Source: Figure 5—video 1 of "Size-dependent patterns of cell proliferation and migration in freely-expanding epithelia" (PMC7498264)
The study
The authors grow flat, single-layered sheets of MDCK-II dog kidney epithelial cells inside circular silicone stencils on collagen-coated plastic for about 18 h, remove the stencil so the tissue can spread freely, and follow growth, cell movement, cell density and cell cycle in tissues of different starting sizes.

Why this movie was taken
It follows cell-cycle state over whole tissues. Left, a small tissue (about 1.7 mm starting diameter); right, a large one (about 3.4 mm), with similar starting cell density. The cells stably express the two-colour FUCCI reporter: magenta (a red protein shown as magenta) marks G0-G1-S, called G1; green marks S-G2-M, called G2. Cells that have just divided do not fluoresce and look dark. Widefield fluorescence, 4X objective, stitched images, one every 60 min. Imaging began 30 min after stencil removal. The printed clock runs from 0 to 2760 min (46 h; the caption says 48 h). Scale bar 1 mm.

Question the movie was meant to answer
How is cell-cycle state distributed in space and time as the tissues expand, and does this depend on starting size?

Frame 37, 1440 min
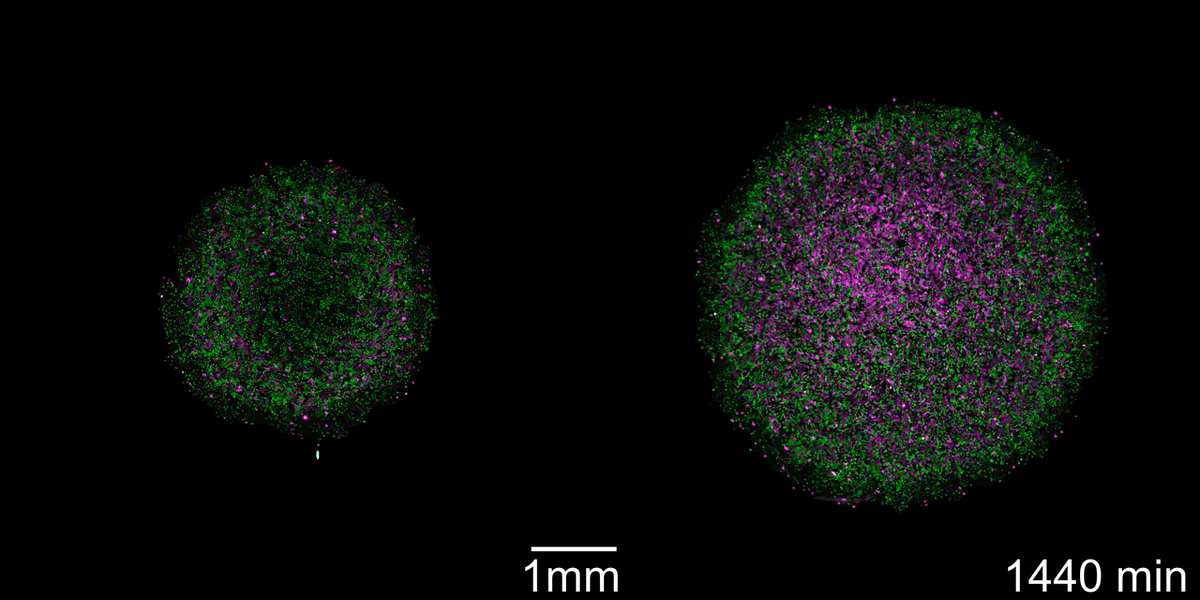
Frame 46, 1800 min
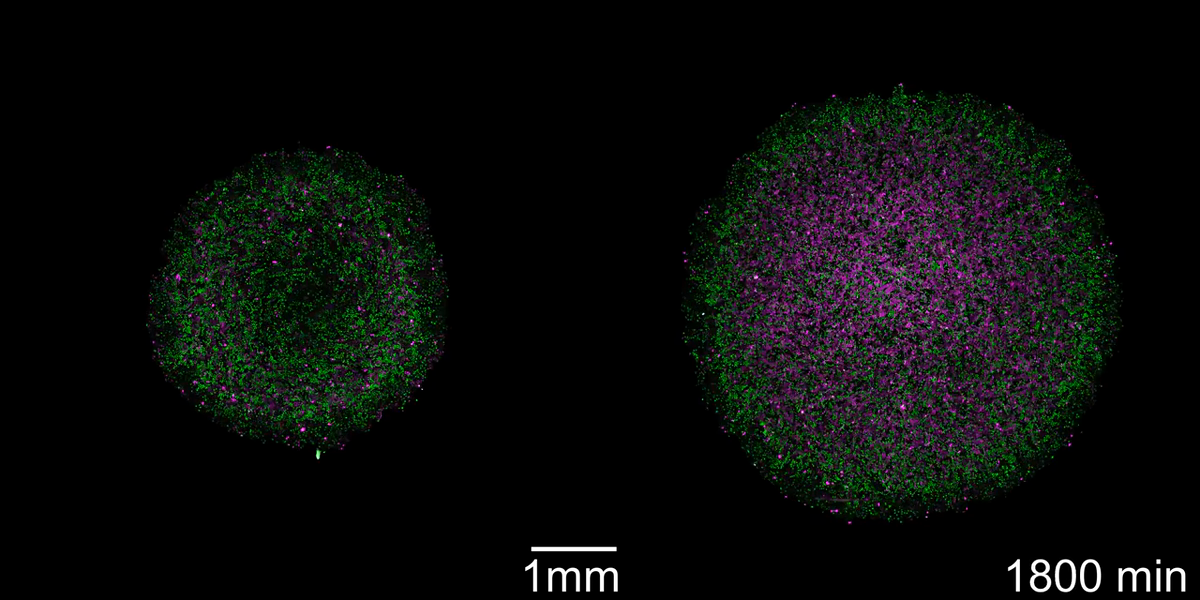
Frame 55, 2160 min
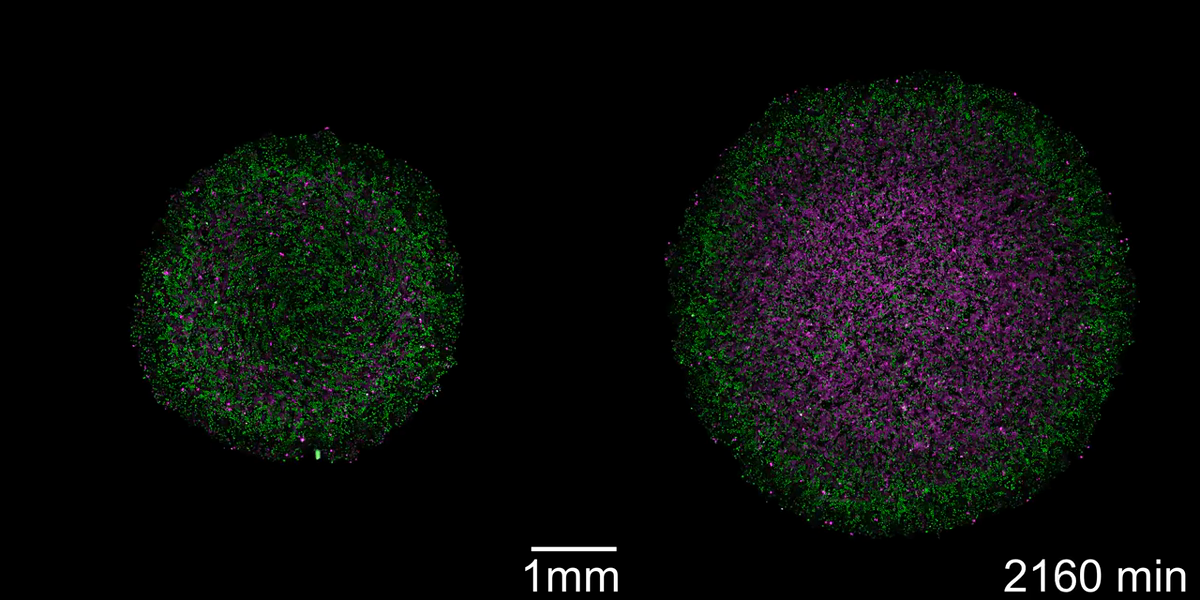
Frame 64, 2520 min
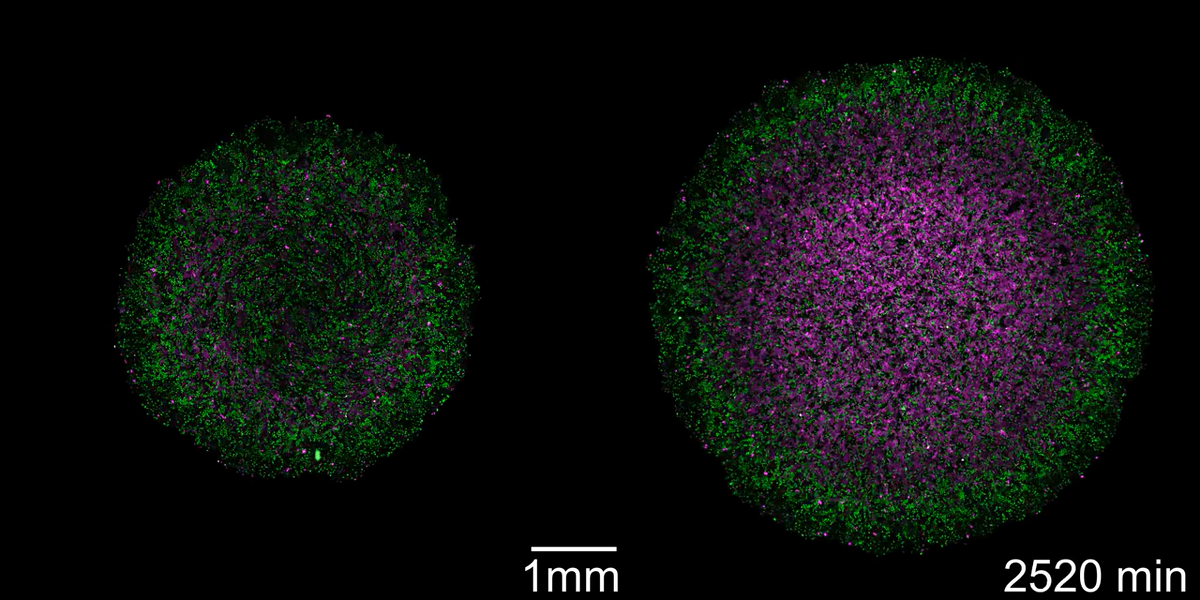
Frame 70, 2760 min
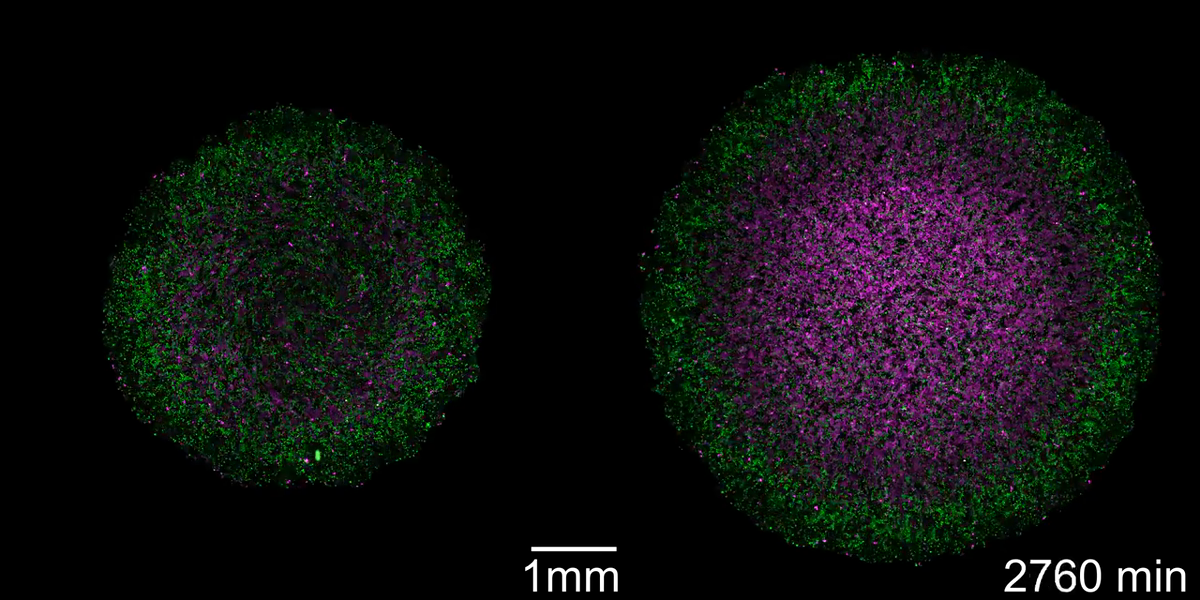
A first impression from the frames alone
G1 cells in the small tissue form a ring, giving three zones instead of the large tissue's two. Seen: from about 1140 min G1 nuclei gather in a ring, with S-G2-M nuclei both inside it and at the margin. The large tissue has one G1 core and one cycling rim. Background: crowding favours G1 in such sheets. Inference: edge distance alone would put G1 at the centre, so the ring may mark a density maximum, with cells crowded between a decompressed centre and a fast margin. It could also mark the shear zone where rotation meets radial flow. It looks like the large tissue's core border with its middle removed. By 2760 min dim G1 nuclei extend inward, so the ring may be the starting point of a late core.

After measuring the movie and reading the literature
Ring of G1 cells in small sheets: already published
In the one small spreading kidney-cell sheet shown, cells that have not yet copied their DNA become enriched in a ring about halfway out, between a swirling middle and a fast rim, and the movie's own paper already plots and names this ring.

Limits first. Cell density could not be measured in this movie, because just-divided cells are dark, and nothing was perturbed. The cause of the ring is therefore untested, and the pixel evidence comes from one small and one large tissue.

The ring itself is real. In the small tissue the G1 share of labelled pixels starts flat (0.26 centre, 0.30 mid-radius, 0.29 edge). By 24 h it is 0.05, 0.23, 0.15, and by 40 h 0.05, 0.26, 0.04. The order holds at four of four late times and under every threshold and normalisation tried. The ring beats both neighbours in 12 of 12 sectors at 24, 32 and 40 h, and in 10 of 12 at 19 and 46 h. The large tissue shows one G1 core and a cycling rim. "Enriched" is the right word: the share is 0.2-0.36.

Why there? The reader offered crowding or shear. From 27 h, G1 goes with slowness: the G1 peak lies within 0.2 mm of the speed minimum in 10, 10 and 7 of 12 sectors, and the link survives holding shear fixed. Shear does worse, matching in 4, 4 and 5 sectors, with no positive link once speed is held fixed. But at 20-26 h, when the ring is already present, speed does not predict it at all (rho 0.03; 5 of 12 sectors), and shear matches in 1 of 12. For that period the best candidate is the ridge in the paper's average density map, which I read by eye at about the ring's radius, or cell-cycle phase left from the early division pulse. I put crowding, later with slowing, at about 60%.

Present crowding is not the whole account. Late on, the centre of small tissues is about as dense as the ring, yet in this tissue its G1 share is half. A lag would explain this, but density and G1 come from different tissues.

None of the main finding is new. The legend of Figure 5B names "a G1-dominated transition zone" from 16 h "interposed between G2-dominated center and edge zones", averaged over five small tissues. The text reports the late rise of G1 at the centre as the vortex weakens. The slow annulus, the dense annulus and the vorticity pattern are in Figures 2, 4 and 3 and their supplements.

The one other movie opened has no cell-cycle reporter. What is left is a small check: count density and G1 in the same tissues and ask whether G1 lags crowding.

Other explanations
1. Shear zone between rotation and radial flow (about 10%). FOR: in radial averages shear peaks at 0.9-1.1 mm in t=27-46, close inside the ring; G1-shear rho rises to +0.16 and +0.33 in the last two windows. AGAINST: G1 peak within 0.2 mm of the shear maximum in only 1/12, 4/12, 4/12, 5/12 sectors; with speed held fixed the relation is -0.16, -0.27, -0.28, -0.02; at 20-26 h shear peaks at 0.5 mm against G1 at 1.05 mm. In the large tissue G1-shear is -0.10 to -0.74, and 0.10 or less with speed fixed. The innermost 0.3 mm was excluded from peak searches as noisy. A contribution is not excluded.
2. Left-over cell-cycle phase after the division pulse, with history differing by region (about 20%). FOR: centre G1 share about 0.6 at t=6-9, then near 0-0.15 at t=15; the paper reports a pulse; it could explain onset without a speed dip. AGAINST: the ring lasts over 25 h, longer than the 16 h doubling time used in the paper's model. Not tested by cell tracking.
3. Areal expansion (about 5%). G1-divergence rho changes sign: -0.28, 0.49, 0.38, -0.08. Not consistent.
4. Brightness, focus, cell-height or display artefact (about 3%). AGAINST: flat at t=0, threshold- and normalisation-proof, absent in the large tissue of the same image, and plotted from per-nucleus calls after histogram normalisation. Cell height itself was not measured.
5. Edge distance alone (about 2%). AGAINST: the centre, farthest from the edge, is poorest in G1 at 24 and 32 h.

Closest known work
PMC7498264 (source, opened): same movie, same ring, averaged over five small tissues, named in a legend. Left over here: only the sector and window comparison of G1 with speed and shear in one tissue, and the note that the late centre is dense yet G1-poor. PMC13494834 (opened, passages only): confinement-pressure history sets cell-cycle activity in released epithelial colonies; same memory theme, no ring seen in the passages read. Streichan et al 2014, cited by the source for similar cell-cycle arrest, was not found by search and not opened.

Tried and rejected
Threshold or brightness artefact. Centring error (12 sectors). Shear as main cause (1, 4, 4 and 5 of 12 sectors). Divergence (sign not stable). Speed as the cause of ring onset (rho 0.03, 5/12 sectors), so the speed account is kept only for 27 h onward. Exact density from Fig 4A: figure files were not found in the sandbox, so it was read by eye. Mean tangential speed near zero in the large tissue does not exclude an off-centre vortex; the local shear map in a check replaces that argument.

